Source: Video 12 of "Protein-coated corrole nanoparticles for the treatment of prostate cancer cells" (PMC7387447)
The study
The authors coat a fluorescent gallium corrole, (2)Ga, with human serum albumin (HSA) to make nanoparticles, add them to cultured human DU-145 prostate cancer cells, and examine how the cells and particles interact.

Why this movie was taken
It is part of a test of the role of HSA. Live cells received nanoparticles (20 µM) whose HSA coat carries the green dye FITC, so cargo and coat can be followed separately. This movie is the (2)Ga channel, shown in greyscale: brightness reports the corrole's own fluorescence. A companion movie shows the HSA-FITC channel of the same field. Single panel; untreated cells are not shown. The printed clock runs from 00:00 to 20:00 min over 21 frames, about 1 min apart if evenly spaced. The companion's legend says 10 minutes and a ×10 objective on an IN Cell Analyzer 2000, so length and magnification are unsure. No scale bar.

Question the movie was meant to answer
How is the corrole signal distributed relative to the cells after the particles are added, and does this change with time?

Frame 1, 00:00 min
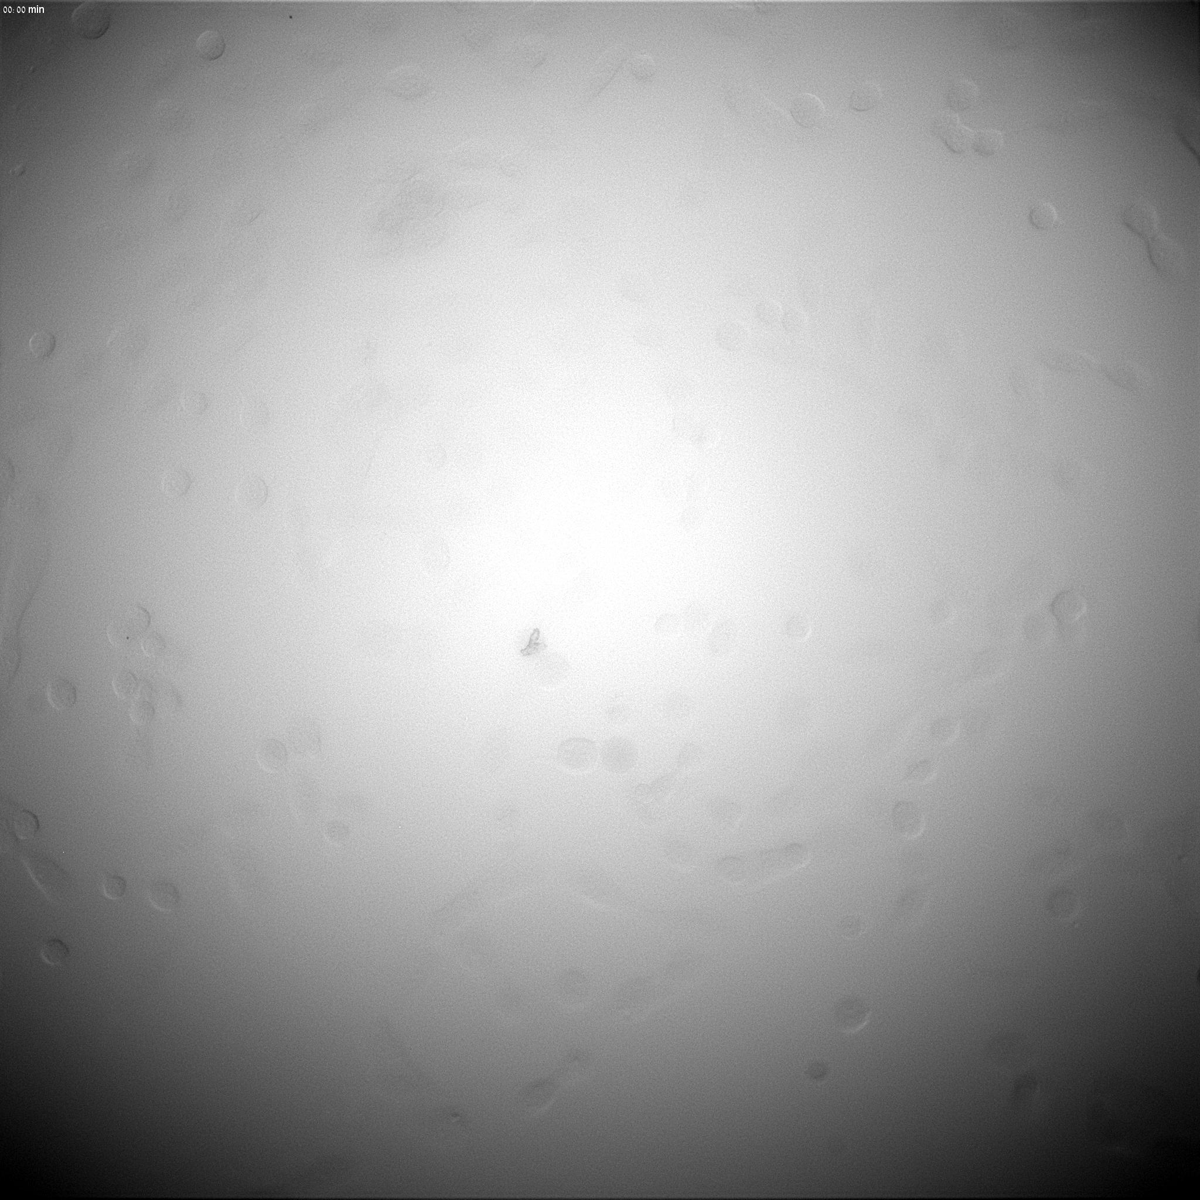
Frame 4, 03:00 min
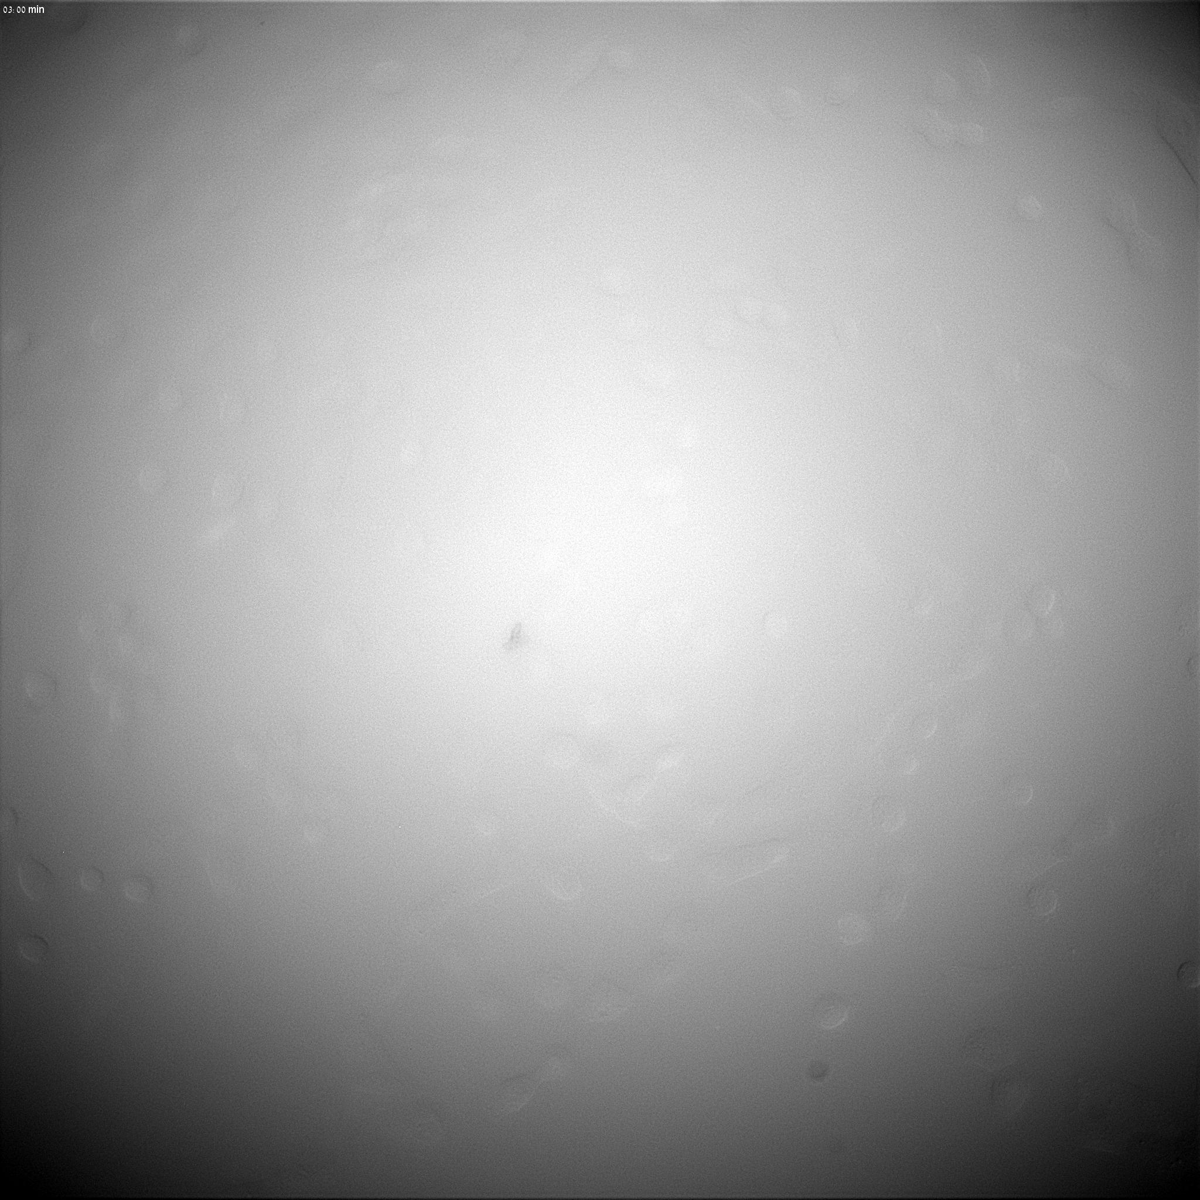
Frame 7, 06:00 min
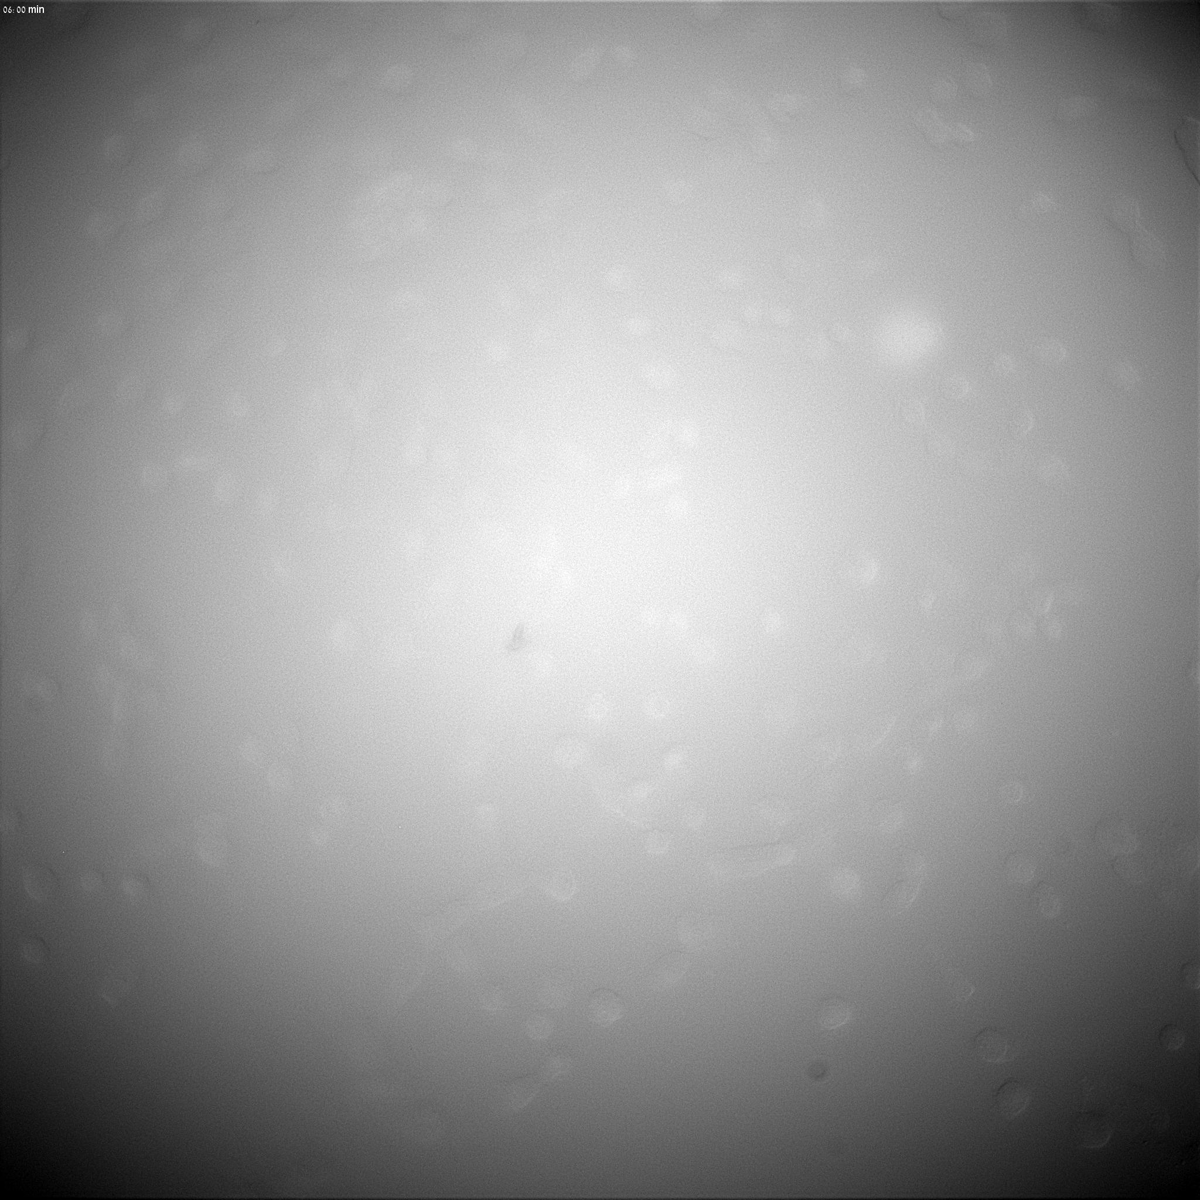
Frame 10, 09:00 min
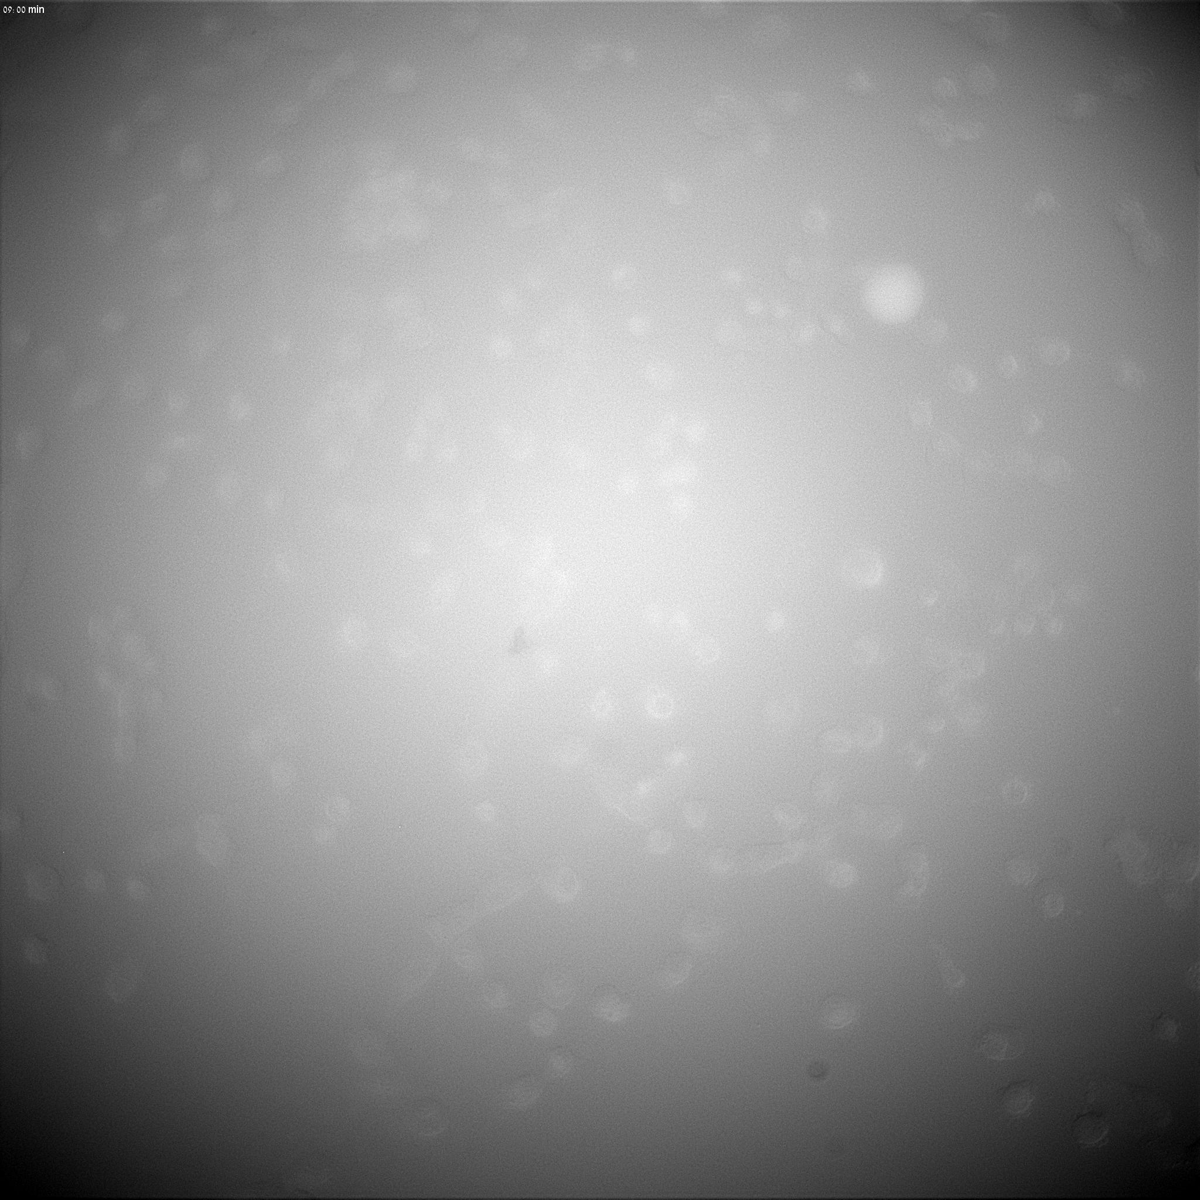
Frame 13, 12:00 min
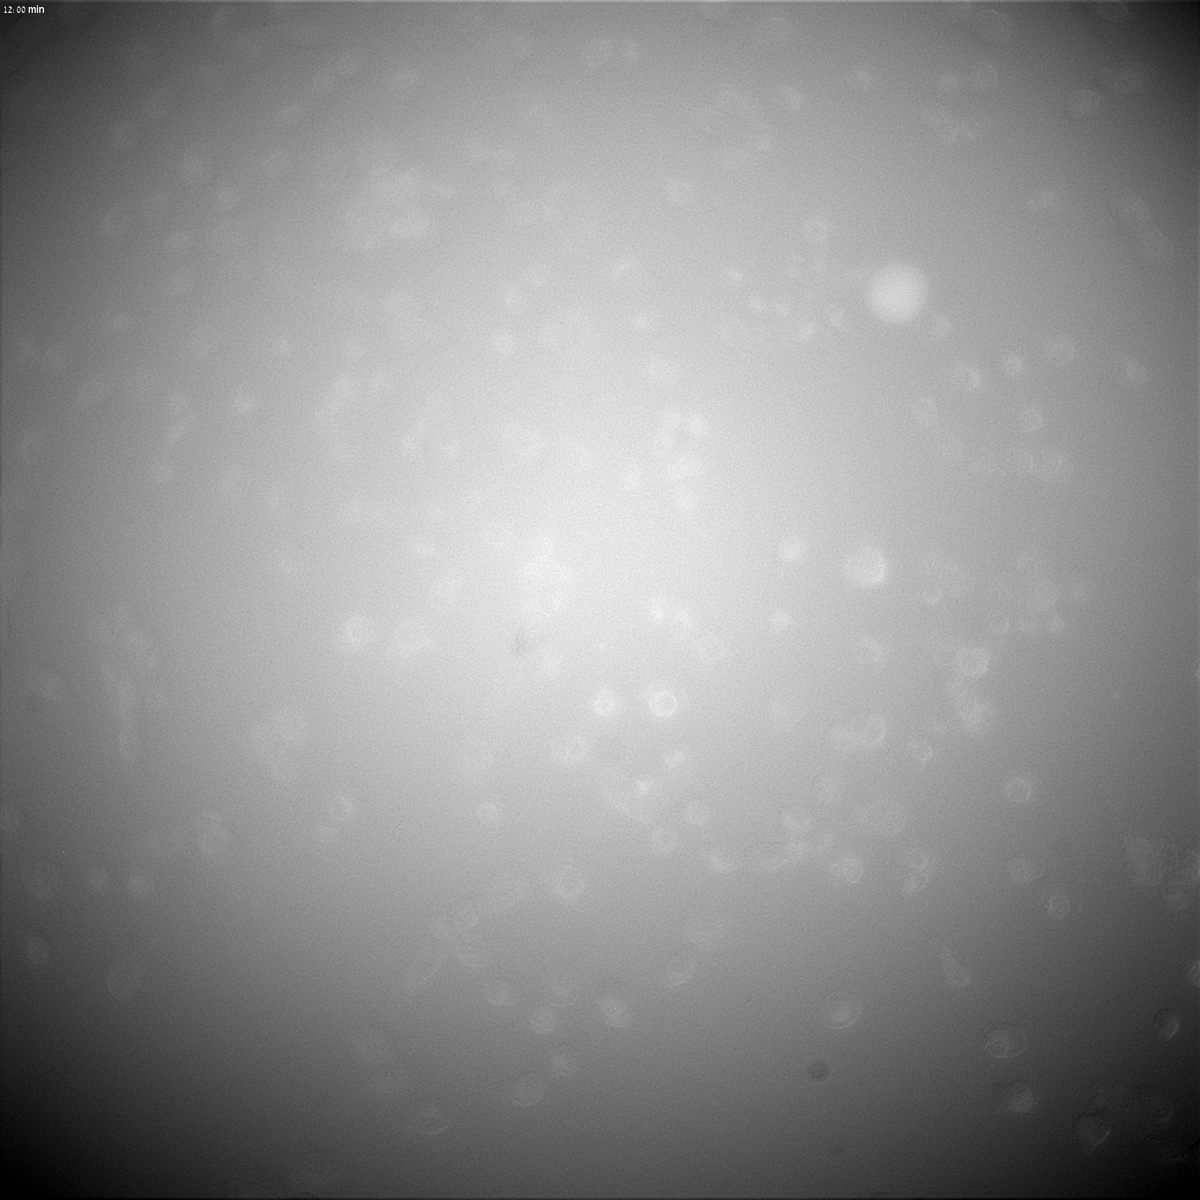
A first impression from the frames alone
Cargo reaches cells in two steps: a slow gain while labelled albumin is excluded, then a further rise when each cell becomes leaky. Seen in frames: cells go from darker than the bath (frame 1) to level (frames 3-5) to brighter (by frame 7), and many rise again later. From the earlier notes on the companion coat channel: most cells still exclude albumin during the first gain, and usually brighten again when exclusion fails. Inference: the hydrophobic corrole passes from its albumin coat to cell membranes without bulk entry of the coat, and membrane failure then exposes more internal binding sites. The coat may therefore act as a donor rather than as an endocytic carrier. Dequenching on release could account for part of the gain with little mass moving.

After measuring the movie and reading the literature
Leaking cells brighten again with the drug
In one filmed field, prostate cancer cells first gained drug fluorescence while shutting out its albumin coat, levelled off, and then brightened again as each cell's membrane became leaky enough to let albumin in; whether that second gain is more drug or brighter drug was not tested.

What cannot be decided comes first: nothing here measures corrole mass, lifetime or an independent integrity marker, so the mechanism of the second step is inference.

The paper asks whether the albumin coat carries gallium corrole into prostate cancer cells or only delivers it to their surface. The first reader saw two steps: corrole gain while labelled albumin is shut out, then more when the cell leaks. Both are in the pixels of this one field.

Cells begin darker than the bath. By frame 7, 82% of 119 tracked cells are brighter than it in corrole while 92% still exclude albumin. Corrole plateaus around frames 10-15. In 51 leaking cells aligned to the loss of exclusion, mean corrole is flat beforehand (0.030) and reaches 0.065 two frames later. All 51 exceed the same-frame median of still-intact cells, which drift down instead of rising. A larger aperture gives the same step.

Confocal Videos S8 and S9 supply the test the reader wanted for the first step. Interiors are black in albumin while cytoplasmic corrole rises, supporting surface transfer without bulk coat entry. For the second step they are weak support: one of four leakers is clean, its cytoplasmic corrole going from 116 to 214. Of the others boxed, one rises no more than the best intact cell, and a focus shift affects all.

Bath filling or FITC bleed-through may supply most of the initial widefield jump. Exclusion alone predicts 0.019 of the median 0.024, and about 8 of 51 cells do not exceed it. It does not fit what follows: 37 of 37 cells keep rising, at 1.3-1.65 times the albumin change against 0.22 expected. Two leaky confocal nuclei are brilliant in FITC yet dark in corrole, although in the clean cell nuclear corrole also doubled. Dequenching remains open.

The first step is the authors' own conclusion: corrole inside within 5 minutes, coat after 15, release on surface binding, not blocked by endocytosis inhibitors. In the text and Figs 5-7 they do not treat late coat entry as membrane failure or report a second cargo gain; Fig. 5c rises then falls. Of the papers opened, the source is nearest; others show separate cargo and carrier kinetics or loading followed by permeabilization.

Verdict: observation confirmed, interpretation partly supported. What is left as new is a per-cell second corrole-signal rise at leakage, a case of a familiar kind. Late corrole or coat signal may therefore partly report cell death.

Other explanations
1) Bath fills the excluded volume, or FITC bleeds into the corrole channel. As sole cause about 10%, as a large part of the initial widefield jump likely. For: step size follows the FITC step (rho 0.63); the frame-1 ratio (0.22) predicts +0.019 of +0.024; about 8 of 51 cells do not exceed it; that ratio may be too low because corrole had already bound by frame 1. In confocal cell A the nucleus, filled with FITC, also doubles in corrole (50 to 100). Against: post-leak corrole rises 1.3-1.65 times the FITC change; confocal red bath is only 8-12; in cells C and D the FITC-brightest nucleus is dark in corrole.
2) Dequenching or a changed environment with little mass moving, about 25%. No test available; lifetime imaging needed.
3) Condensation, collapse or focus, about 15%. For: cell A's section shrinks about 25%; the confocal shift at frames 24-26 also dims intact cells, and intact boxed totals later rise 13-21%. Against: widefield step holds with a 20-px aperture, 51 of 51, although that aperture can include leaking neighbours.
4) Coat-carried entry by endocytosis from the start. Against: FITC-black interiors with rising corrole; inhibitors raise uptake (Fig. 7). Small endosomes below detection are not excluded.
5) Higher load makes cells leak earlier: weak, rho -0.23, p=0.07.
6) Imaging light promotes leakage: untested.

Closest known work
Nearest: PMC7387447 (source, opened). Same: cargo enters before coat, surface release. Left as new: the corrole curve of single cells aligned to loss of albumin exclusion, showing a second rise. PMC9841519 (opened, passages): same group, same corrole with transferrin coat; restates surface release and necrosis, no coat/cargo timing at leakage. PMC7072360 (opened, passages): pheophorbide and micelle polymer enter with different kinetics; two phases over hours, attributed to direct transfer plus endocytosis, not leakage. PMC2939899 (opened, passages): a chlorin fills internal membranes, then light makes cells PI-permeable; no further uptake at leakage in those passages. Not opened, abstract or opening only: PMC6381154 (earlier corrole/protein particles), PMC9863766 (sensitizer brightens on membrane interaction, favours dequenching), PMC5574961 and PMC13628624 (dye entry after permeabilization, the known general kind).

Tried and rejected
Two background-flattening attempts failed; local median used. Early corrole load as a predictor of leakage: not significant. In-plane collapse as the cause of the widefield step: not supported (larger aperture). Bath filling or bleed-through as the whole second rise: not supported for most cells, but not excluded as a large part of the first jump, nor for about 8 of 51 cells. Confocal cells B, C and D set aside as clean evidence because intact cells dim too at frames 24-26. Searches did not turn up the second corrole gain.

